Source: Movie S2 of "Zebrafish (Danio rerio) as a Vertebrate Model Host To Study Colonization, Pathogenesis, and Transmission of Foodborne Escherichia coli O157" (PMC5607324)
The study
The authors feed living zebrafish larvae Paramecium caudatum loaded with enterohaemorrhagic E. coli (EHEC) O157:H7, then follow the bacteria, the host response and bacterial gene expression in the transparent fish.

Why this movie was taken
It is a time-lapse of one larva, infected at 4 days postfertilization with foodborne wild-type Sakai EHEC (Stx-negative; 10^8 CFU/ml, 2 h exposure). The bacteria carry mCherry (red, marks the bacteria) and LEE1::gfp (green, reports activity of the LEE1 promoter of the locus of enterocyte effacement, which encodes a type 3 secretion system); red and green together look yellow. Fluorescence is overlaid on a grey transmitted-light image. Larvae for live imaging were anaesthetised, held in agarose and kept at 32°C. Single panel, 41 frames, described as covering 20 h postinfection; the exact start time and frame interval are not stated. No clock or scale bar is visible in the two frames checked.

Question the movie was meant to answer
Where in the larva are the bacteria over time, and is the LEE1 reporter active in them, and if so when and where?

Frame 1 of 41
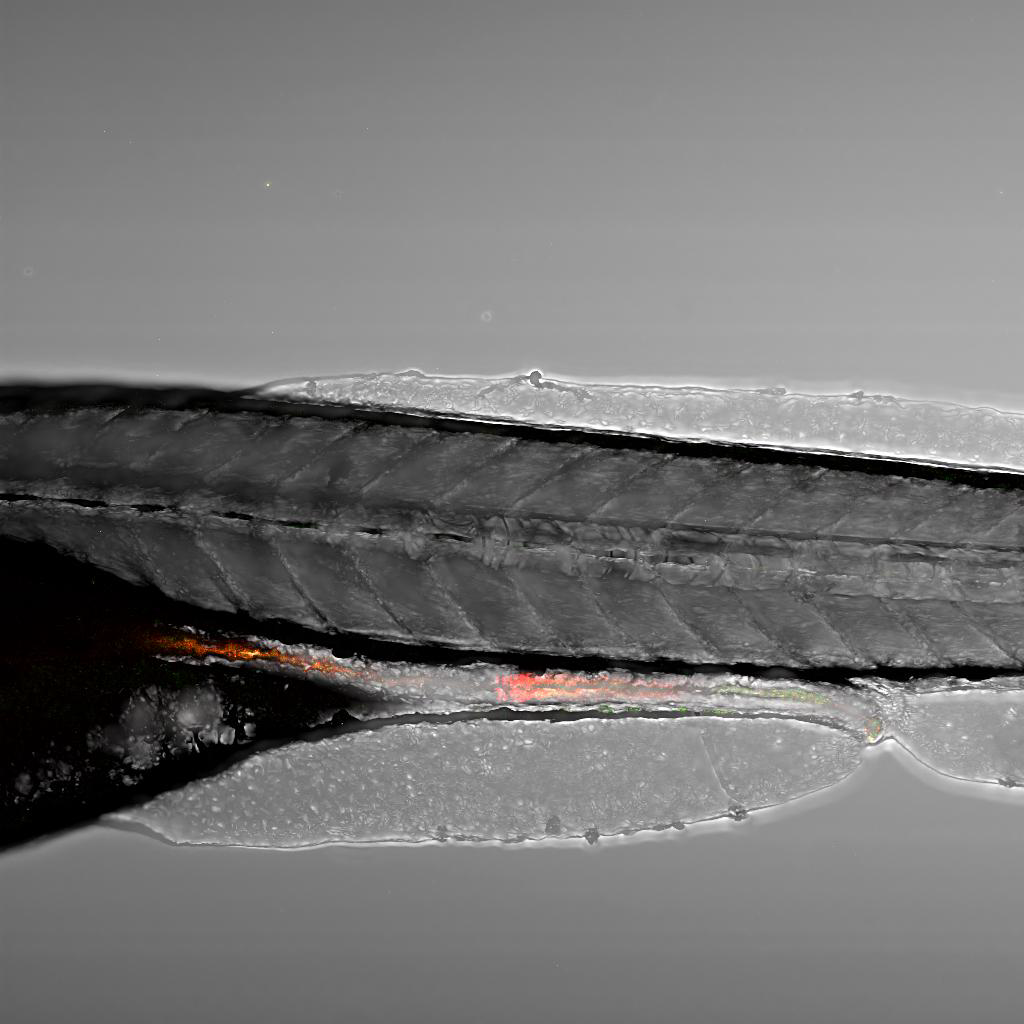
A 4-day-old zebrafish larva digests food in a simple epithelial tube: the intestinal bulb leads into the mid-intestine and then the hindgut, which opens at the vent. Smooth muscle drives the contents tailward, so a swallowed pathogen must resist washout, for instance by attaching to the wall or multiplying. Here EHEC arrived inside digested Paramecium prey. mCherry tracks the bacteria, while GFP asks whether they have switched on LEE1, part of the island encoding the type 3 secretion system that, in mammalian hosts, supports intimate attachment to enterocytes.

At the start, bacterial signal is confined to the gut, with none evident in the trunk muscle or fin folds. In the mid-intestine, mCherry and GFP overlap in a narrow luminal strand, suggesting LEE1 is already active in some bacteria, though GFP may persist from earlier expression. Farther back, a mCherry-dominated stretch a little over two muscle segments long begins abruptly and spans much of the gut's width. Besides a packed bolus, two readings compete. In other larvae, EHEC settled as a stable, LEE1-low population at the midgut-hindgut boundary (PMC13248669). Lysosome-rich enterocytes near here also take up free mCherry, most strongly at the front of their zone (PMC11906160); this stretch too is brightest at its front, so mCherry from digested bacteria, with GFP dimmed by acid, is plausible. Weak mixed signal reaches the vent, consistent with some material already leaving; gut autofluorescence could contribute to the faint GFP-channel signal there.

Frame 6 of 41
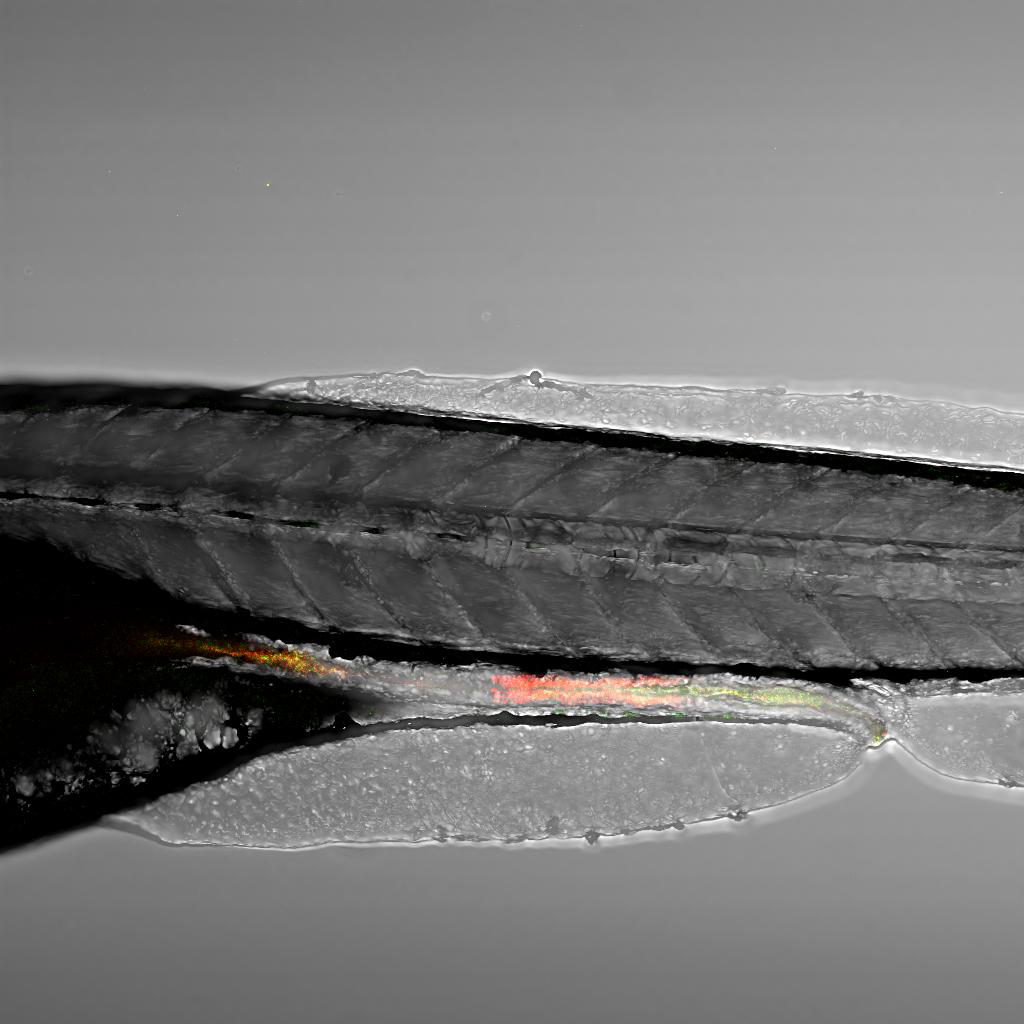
The gut wall and its contents are now behaving differently. Luminal material keeps shifting: the mid-intestinal strand changes shape and extent, while the mixed signal near the vent thins, broadens, then forms a strand reaching the opening. This fits intermittent gut contractions moving and probably expelling bacteria, although no expulsion is visible.

By contrast, the mCherry-rich stretch keeps its sharp front border and becomes fuller and brighter, forming bands along both walls around a paler, GFP-containing core. A loose bolus should have drifted with the surrounding contents, so this favours the earlier idea that lysosome-rich enterocytes are taking up mCherry from digested bacteria. Bacteria adhering to the wall remain an alternative, as individual cells are not resolved.

In the mid-intestine, GFP has become more prominent relative to mCherry, though unevenly. LEE1 may be increasingly active there, but turnover of the bacteria in view or mCherry loss could also shift the balance. No bacterial signal is evident beyond the gut.

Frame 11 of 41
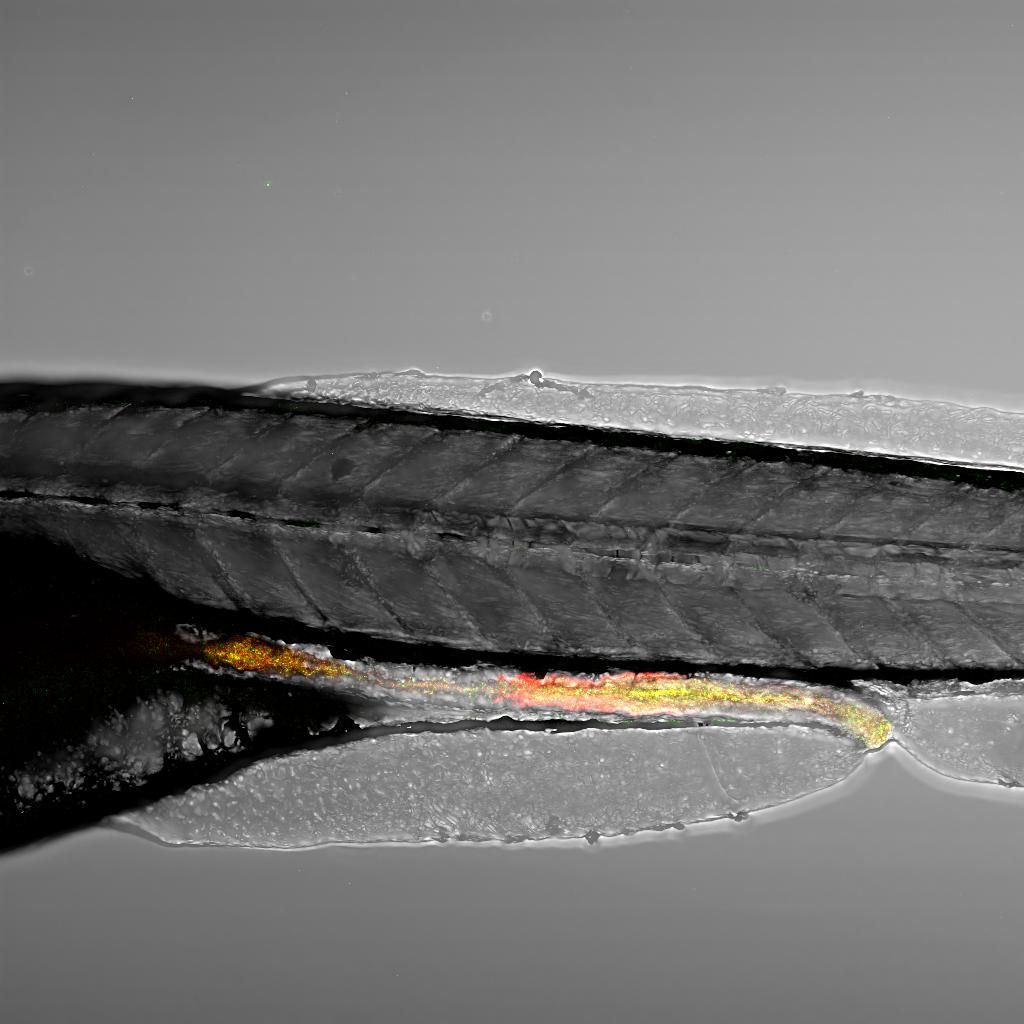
The larva is now loading its hindgut with LEE1-reporting bacteria. At first the lumen behind the mCherry-rich stretch gains signal gradually, as a GFP-rich patch that strengthens, lengthens and shifts toward the vent. Then, between two successive frames, bright material carrying both mCherry and GFP fills the lumen from within that stretch almost to the vent, roughly doubling the hindgut signal, and next it pools in the terminal hindgut. So abrupt a change favours gut contractions delivering bacteria from farther forward over local growth. GFP also falls relative to mCherry as the hindgut fills, moving toward the mid-intestinal balance; synchronous LEE1 induction in resident bacteria would have raised it. A thin strand now links the two regions, yet the mid-intestine has not emptied, so bacteria are probably being resupplied from the bulb or by multiplication.

The mCherry-rich edges barely moved as the double-positive core passed between them, which strengthens the case for wall-associated signal, whether absorbed protein or adherent bacteria. GFP shows that the luminal bacteria have expressed LEE1, but not where they switched it on. Bacterial signal still stays within the gut.

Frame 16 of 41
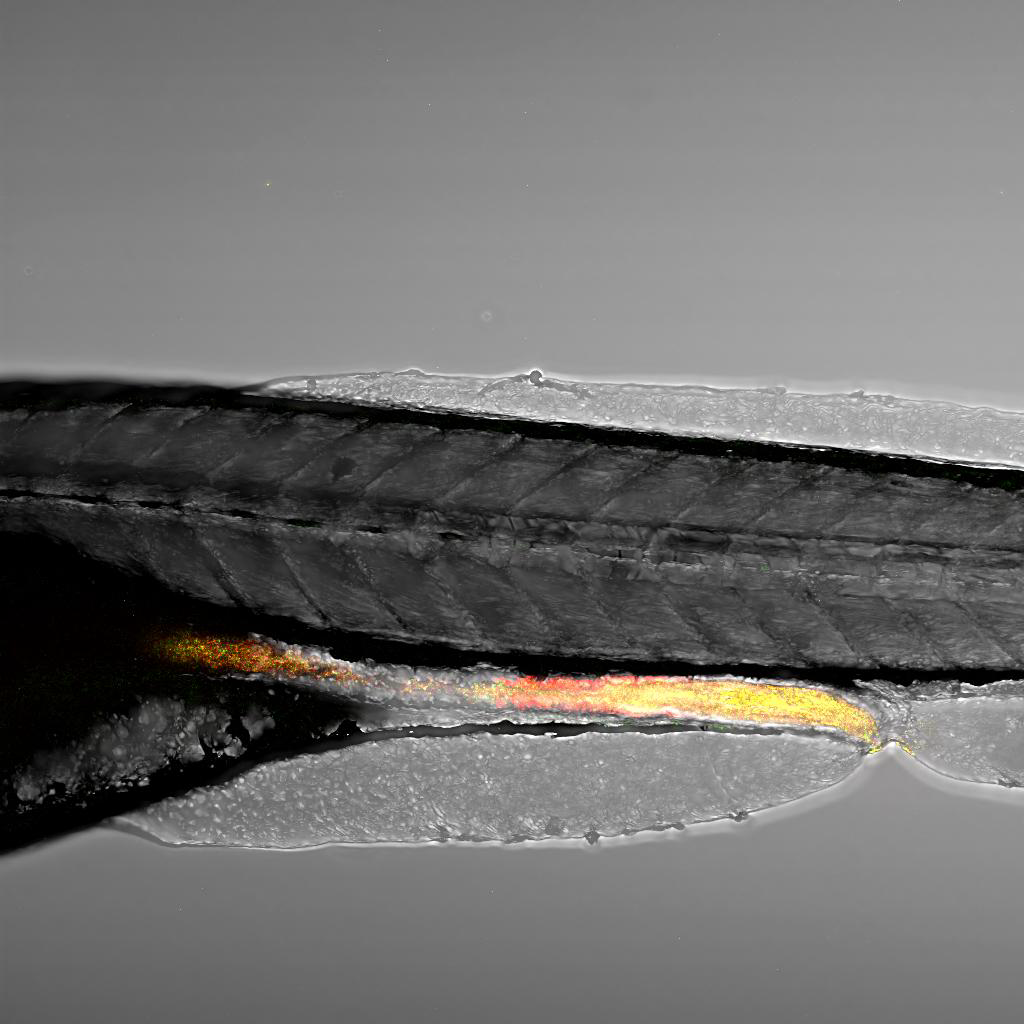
The hindgut is now acting as a reservoir that fills, holds and partly empties. Material carrying mCherry and GFP first widens its lumen, then narrows into a column reaching the vent. Later it swells the terminal hindgut into a smooth, rounded sac that stops short of the opening, as expected if the anal outlet is closed. In the current frame the sac has slimmed and specks of signal lie at and just beyond the vent, the first good evidence of expulsion, probably driven by hindgut contraction with relaxation of the outlet.

The larva nevertheless retains more bacterial signal here than before, so supply outpaces loss. A small double-positive patch ahead of the mCherry-rich stretch, with mid-intestinal material persisting, supports delivery from farther forward, though multiplication in the hindgut may contribute. The mCherry-rich borders still hold their place. The shed material also carries GFP, so bacteria that have expressed LEE1 are not all retained by attachment.

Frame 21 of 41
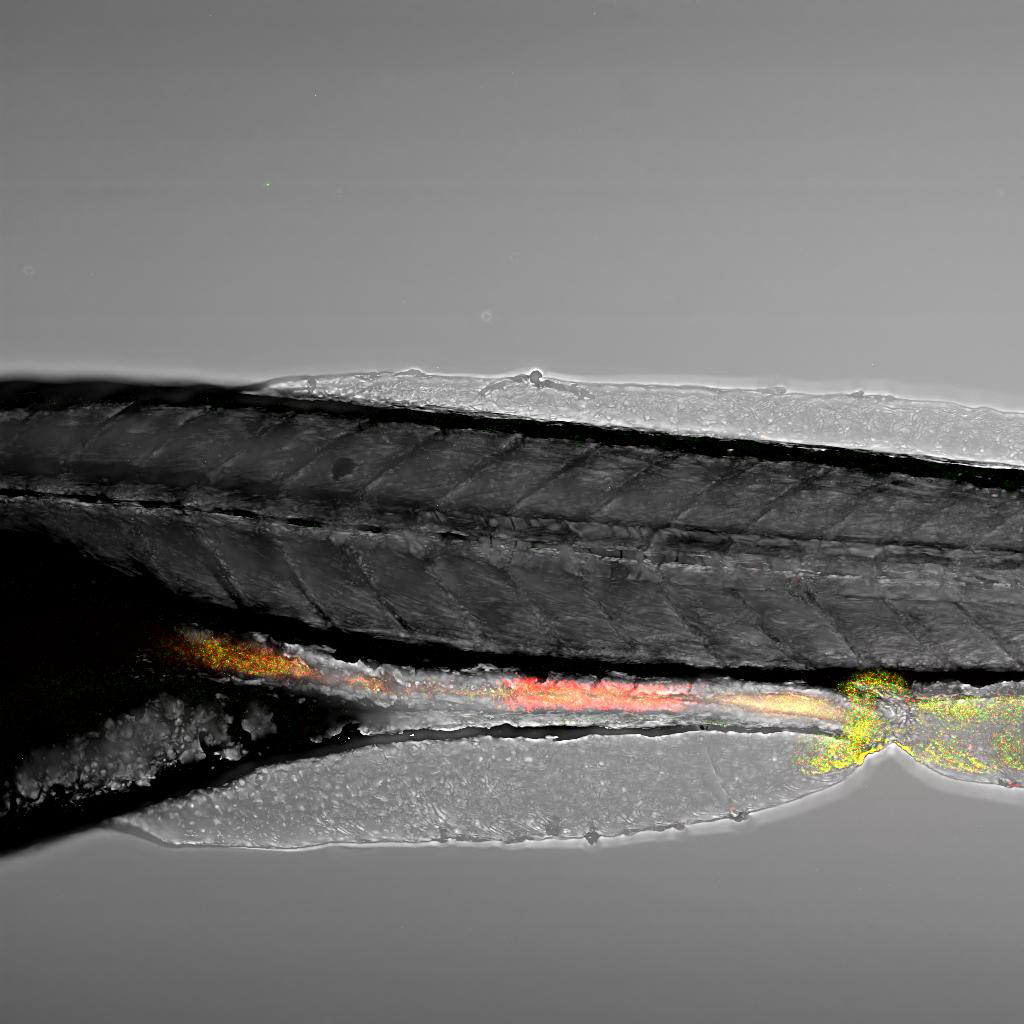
The larva has defecated: in a single frame step, the distended hindgut collapsed around a thin strand, losing about four-fifths of its mCherry signal, and material carrying mCherry and GFP appeared around the vent and over the fin fold behind it. Such speed implies muscular expulsion through a relaxed outlet. The signal outside the gut is therefore probably shed bacteria trapped by agarose against the skin; tissue invasion would be unlikely to spread so fast, though depth is not resolved.

The hindgut then partly refills and thins again, never regaining its earlier load. The external deposit meanwhile keeps intensifying, even across steps in which the hindgut is not losing signal, so growth or fluorophore maturation outside is as likely as further small releases.

The mCherry-rich segment survived the purge in place while much of its double-positive core left, the strongest evidence yet that its signal is wall-associated. The shed material is relatively GFP-rich from its first appearance, so bacteria leave still carrying LEE1 reporter. Because that balance then hardly changes, new promoter activity outside is not indicated; persisting GFP, or less loss of GFP light once the bacteria are no longer under tissue, would explain it.

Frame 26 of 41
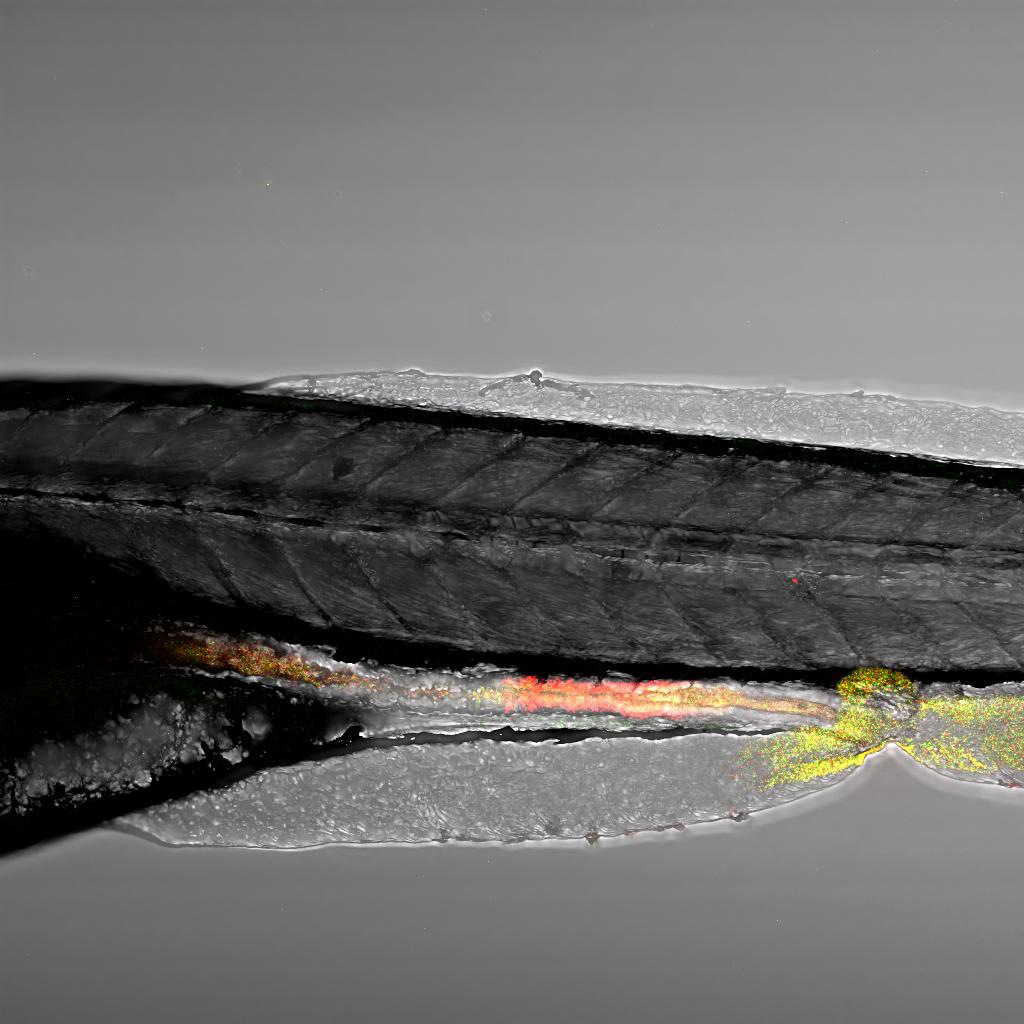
The larva's hindgut now cycles repeatedly between filling and emptying. Double-positive contents distend it, almost disappear by the next frame, leave a thin strand, then fill it again before slimming to the current column. Refilling this fast is hard to explain by growth in place. The second filling coincides with a nearly continuous trail from the mid-intestine, so forward bacteria probably still supply it. The first emptying coincides with the external deposit spreading headward along the ventral fin fold, which supports defecation. The second has a less clear external counterpart, so some contents may have moved back up the gut.

The mCherry-rich segment again outlasts both cycles, consistent with uptake into the wall or adhesion. Luminal and shed bacteria retain LEE1 reporter, without a clear new induction step.

A small mCherry-positive speck in the trunk becomes clear and stays put. It could be bacteria or debris on the skin, autofluorescence, or bacterial material inside a host cell; one speck does not establish invasion.

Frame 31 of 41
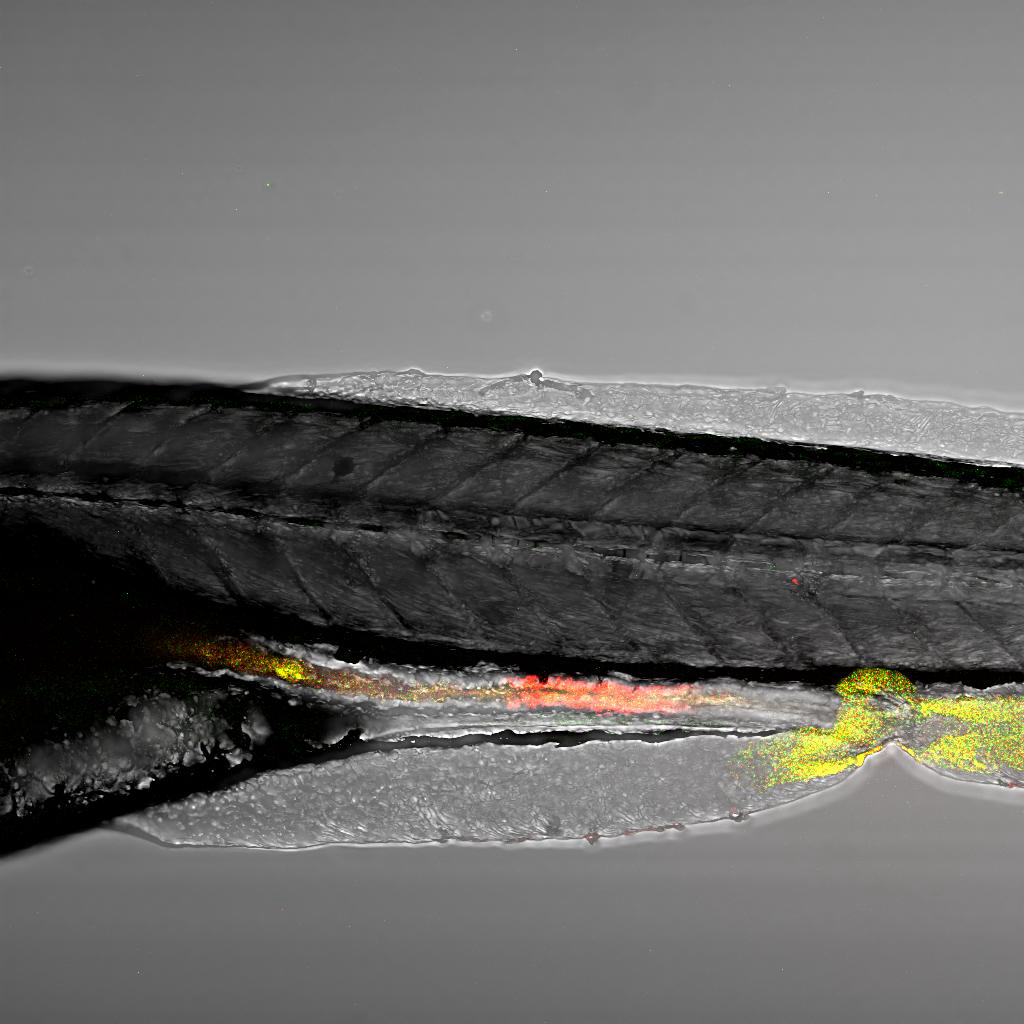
The larva completes another filling and emptying cycle, leaving its hindgut nearly free of luminal bacteria. Double-positive contents first form one continuous column from the mid-intestine through the mCherry-rich segment to the vent, then thin and nearly vanish. The deposit outside the vent brightens while its headward edge holds, which fits further shedding, though growth or fluorophore maturation there could contribute. The trail ahead of the segment also thickens at the last step, so some backflow remains possible.

As its double-positive core empties, the segment becomes almost uniformly mCherry-dominated across its width, probably because collapse of the lumen brings the labelled walls together. This again supports wall-associated signal, but cannot separate uptake from adhesion.

Farther forward, a GFP-rich focus shows faintly, is lost as the column passes, then re-forms, becomes compact and bright, and moves tailward by about two-thirds of a muscle segment in the last two steps. It is probably a bacterial clump carried by the contents rather than fixed to the wall. Its higher GFP relative to mCherry suggests stronger accumulated LEE1 reporter, perhaps local induction, although mixing or gathering of already GFP-positive bacteria could produce it. The trunk speck remains stationary and shows no spread.

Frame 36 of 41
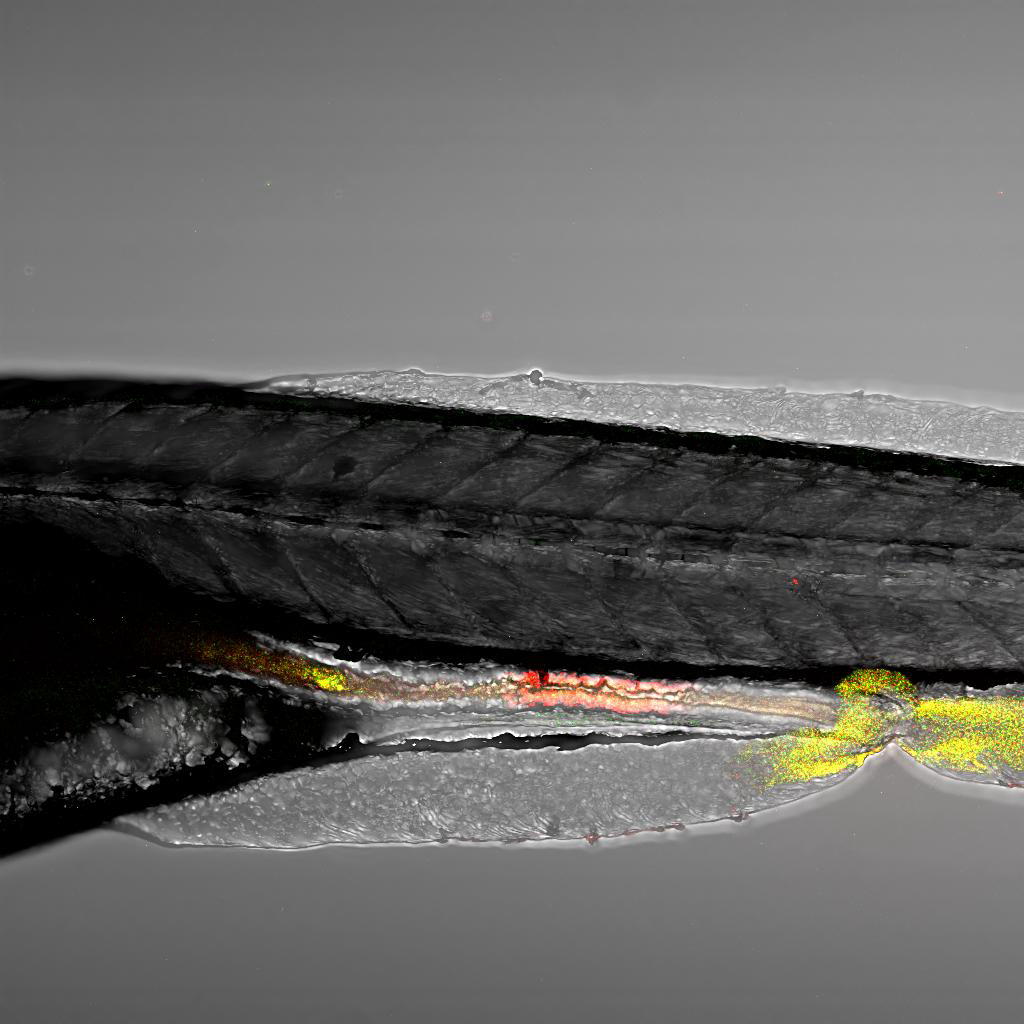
The larva's gut is in a quieter phase: it trickles bacteria into the hindgut without filling it again. A thin double-positive strand returns to the lumen by the next frame and stays narrow, nearly reaching the vent. Less material arriving from the bulb, weaker contractions or a pause between cycles could each explain this. Although no purge is evident, the deposit over the fin fold behind the vent still brightens, by about a fifth, while the parts at and ahead of the vent hold steady. Without a matching discharge, growth, maturing fluorophore or slow seepage explains this better than defecation.

The GFP-rich mid-intestinal focus advances tailward by about half a muscle segment in uneven steps. Once it slips back slightly and dims in both channels, then recovers by the next frame. Contraction, mixing or a brief move out of focus would dim both fluorophores together, so this is no case for LEE1 switching. Its nearly constant size and movement with the contents support a cohesive luminal clump, perhaps held together by mucus, over a colony fixed to the wall.

In the mCherry-rich segment, two bands again separate around a slender core, as expected if a collapsed lumen has reopened slightly. Each band fills most of the thickness of the epithelial layer, which favours mCherry inside enterocytes over a thin coat of bacteria on their surface, though individual cells are not resolved. The trunk speck shows no spread.

